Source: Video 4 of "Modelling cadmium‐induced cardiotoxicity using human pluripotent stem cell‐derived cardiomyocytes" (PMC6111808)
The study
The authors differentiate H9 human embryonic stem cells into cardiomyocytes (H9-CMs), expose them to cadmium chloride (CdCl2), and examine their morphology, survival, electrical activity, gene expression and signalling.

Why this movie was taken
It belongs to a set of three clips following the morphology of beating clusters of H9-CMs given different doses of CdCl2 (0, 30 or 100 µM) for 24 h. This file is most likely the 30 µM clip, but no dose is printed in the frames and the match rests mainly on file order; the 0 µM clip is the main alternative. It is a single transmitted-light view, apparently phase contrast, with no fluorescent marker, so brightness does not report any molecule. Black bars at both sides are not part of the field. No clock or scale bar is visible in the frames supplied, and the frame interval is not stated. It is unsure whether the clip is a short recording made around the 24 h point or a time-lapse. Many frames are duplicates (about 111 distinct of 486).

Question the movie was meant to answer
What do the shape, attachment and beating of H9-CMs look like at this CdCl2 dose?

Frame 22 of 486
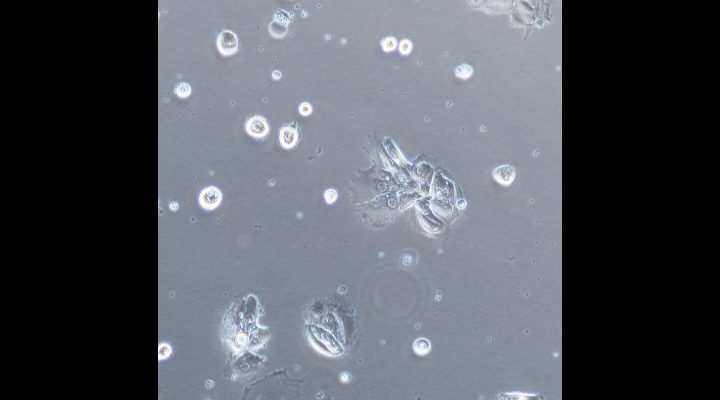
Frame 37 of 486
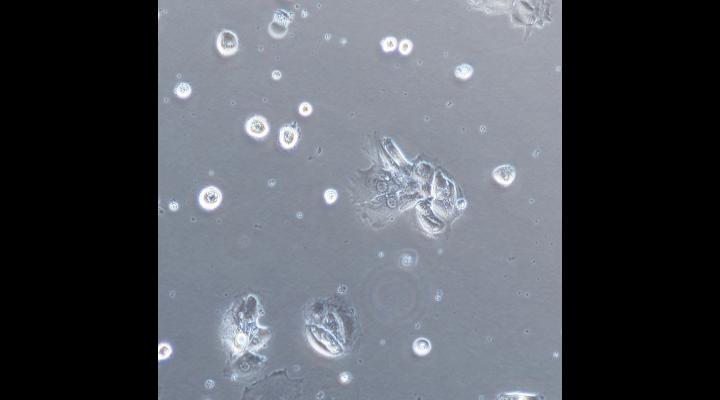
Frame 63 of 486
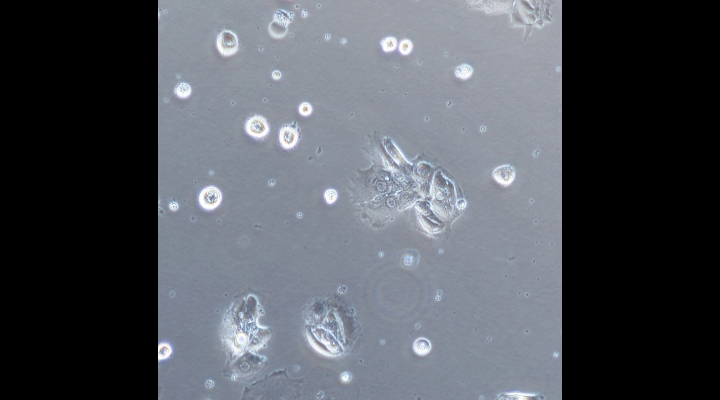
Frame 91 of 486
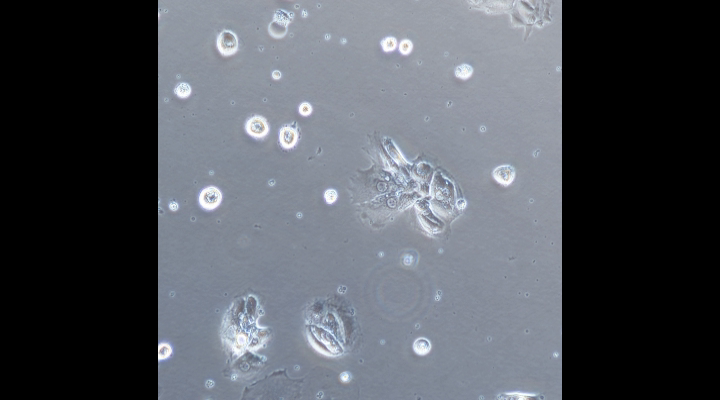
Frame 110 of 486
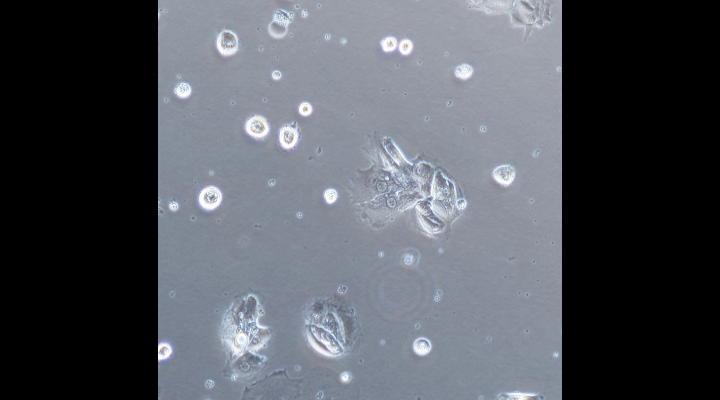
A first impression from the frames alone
Each beat crosses the island as a fixed two-step sequence, with a lag too long for ordinary electrical spread. Seen: in all seven beats the flat side and junction shorten first. The thick cell is stretched, then becomes narrowest about 20-28 frames after onset (near frames 37, 106, 175, 248, 315, 383-390 and 458). That lag is roughly a third of the 69-frame cycle, so the fraction does not depend on the unknown frame interval if playback is uniform. Established: an action potential normally crosses a few coupled cardiomyocytes in a small fraction of a cycle. Inference: simple conduction delay would need extremely slow coupling. Other possibilities are a slow intercellular calcium wave, slower force development in the thick cell, or triggering by the stretch it receives. The 1:1 locking over seven beats shows that the two parts are linked in some way.

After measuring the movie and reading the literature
Neighbouring heart cells pull each other in sequence
In all seven beats of one small island of human heart cells, one side shortens first and stretches a thick neighbour, which then shortens in turn; the timing does not require a slow signal between them, although no voltage or calcium was recorded to settle the cause.

The decisive test, voltage or calcium in both parts, cannot be run on this movie, so the cause stays untested. What is seen is clear, in one island and seven of seven beats. The flat cytoplasm and junction shorten and the thick neighbour is stretched. The thick cell then narrows below its resting length and pulls the flat side out again. After collapsing duplicate frames, I tracked its edges: 0.62 ± 0.03 px wider, then 1.00 ± 0.11 px narrower, against resting noise of 0.016 px. It was narrowest 22.3 ± 2.1 frames after onset, a third of the cycle. The first reader saw this correctly.

The inference from it is too strong. That lag runs from onset to peak, and a peak does not date a cell's activation. Net narrowing begins by about 5 frames and passes rest at 10.2 ± 1.2 frames. The ends of the island hardly move, so inside it one part can shorten only if another lengthens. Two elements that raise force at different rates must then show stretch followed by shortening, even if excited together. In a toy model, delays of 0-5 frames fit best (rms 0.025-0.079 px), and a 20-frame delay fits worst (0.20-0.21 px). Delays of 5-15 frames are disfavoured but not excluded.

Some measurements lean the other way. Relaxation is sequential in seven of seven beats: 12.3, 21.6 and 29.8 frames from junction to thick cell. A slower twitch would do this, but so would a lag. Both fits with free or scanned delay allow about 2.5-2.8 frames, less than one image interval. I put near-simultaneous tug-of-war at 0.7 and a short real lag at 0.2.

The reversal is not general. Sign-changing strain is clear in two of seven islands, this one and the central island of s003, weak in two more in s003, and absent in three, including both other islands in this movie; floating-cell controls were negative. s005 and s006 do not beat. File order makes this probably the untreated control, so I read no cadmium effect into it.

The source passages and Figures 1-3 and Supplemental Figures 2-3 contain no contraction timing between cells. The phenomenon is already in print: monolayers on rigid plastic or glass show multiphasic, delayed local contraction despite uniform action potentials, and a stiff-ended series model reproduces it (PMC9299844). Left as new is only a beat-by-beat measurement in one sparse island. Whether stretch helps to fire the thick cell is open, and I think it unlikely.

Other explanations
(a) Real activation lag (slow conduction or intercellular calcium wave): about 0.2, mostly for a short lag under about 10 frames. For: fixed order and 1:1 locking in 7 of 7 beats; thick cell half-relaxes 8 frames after x 418-432 and 17 after x 400-418 in the mean, though a slower twitch and the late pull of the thick cell give the same; slightly better fit with 2.5-2.8 frames. Against: net narrowing starts by 5-10 frames; a 20-frame delay fits five to eight times worse. (b) Stretch-triggered contraction of the thick cell: about 0.08. For: stretch precedes narrowing in 7 of 7 beats; stretch-to-narrowing correlation -0.59 (n=7, leans on beat 1). Against: nothing demands it; no beat lacks stretch, so it is untested. (c) Passive recoil: below 0.02; the cell narrows about 1 px below rest and re-stretches the flat side. (d) Frame duplication, drift or focus: below 0.01; opposite motions in one image, quiet background cell, seven repeats, negative controls.

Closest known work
PMC9299844 (opened) is nearest: human iPSC-cardiomyocyte monolayers on rigid glass or plastic. Same: starts are synchronous, then neighbouring areas show multi-peaked or delayed contraction despite uniform action potentials; in its model with stiff ends, high-calcium cells shorten and stretch low-calcium neighbours, then reverse. Differs: continuous monolayers and a 5-unit model, heterogeneity put in as peak calcium. What is left as new is small: a signed, beat-by-beat measurement in one sparse H9 island with an identified thick cell. PMC13574337 (opened): sarcomeres within single iPSC-cardiomyocytes compete in tug-of-war on stiff gels and extend beyond rest; smaller scale and partly stochastic, whereas here the order is fixed. PMC9541716 (not opened; abstract opening only): mechano-electrical interplay in murine cultures, relevant to rival b. PMC7511828 (not opened; abstract opening only): field potential and motion vectors in iPSC-cardiomyocyte sheets.

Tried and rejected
My earlier statement that all parts relax together was wrong and is withdrawn. My earlier count of two of three s003 islands used displacement reversal, which also flags drifting floating cells; the stricter strain test makes it one clear, two weak and one absent in s003, and absent in the other two islands of the main movie. Artefacts: duplicate images collapsed first; background cell quiet at beat frequency. Real seconds are not recoverable. Unsigned block activity shows islands in one field out of step with one another but gives no direction. Vertical shortening of the thick cell is inconclusive: Poisson effect and an adjoining lower cell. Individual model parameters are not identifiable; only the ranking of delays is used.

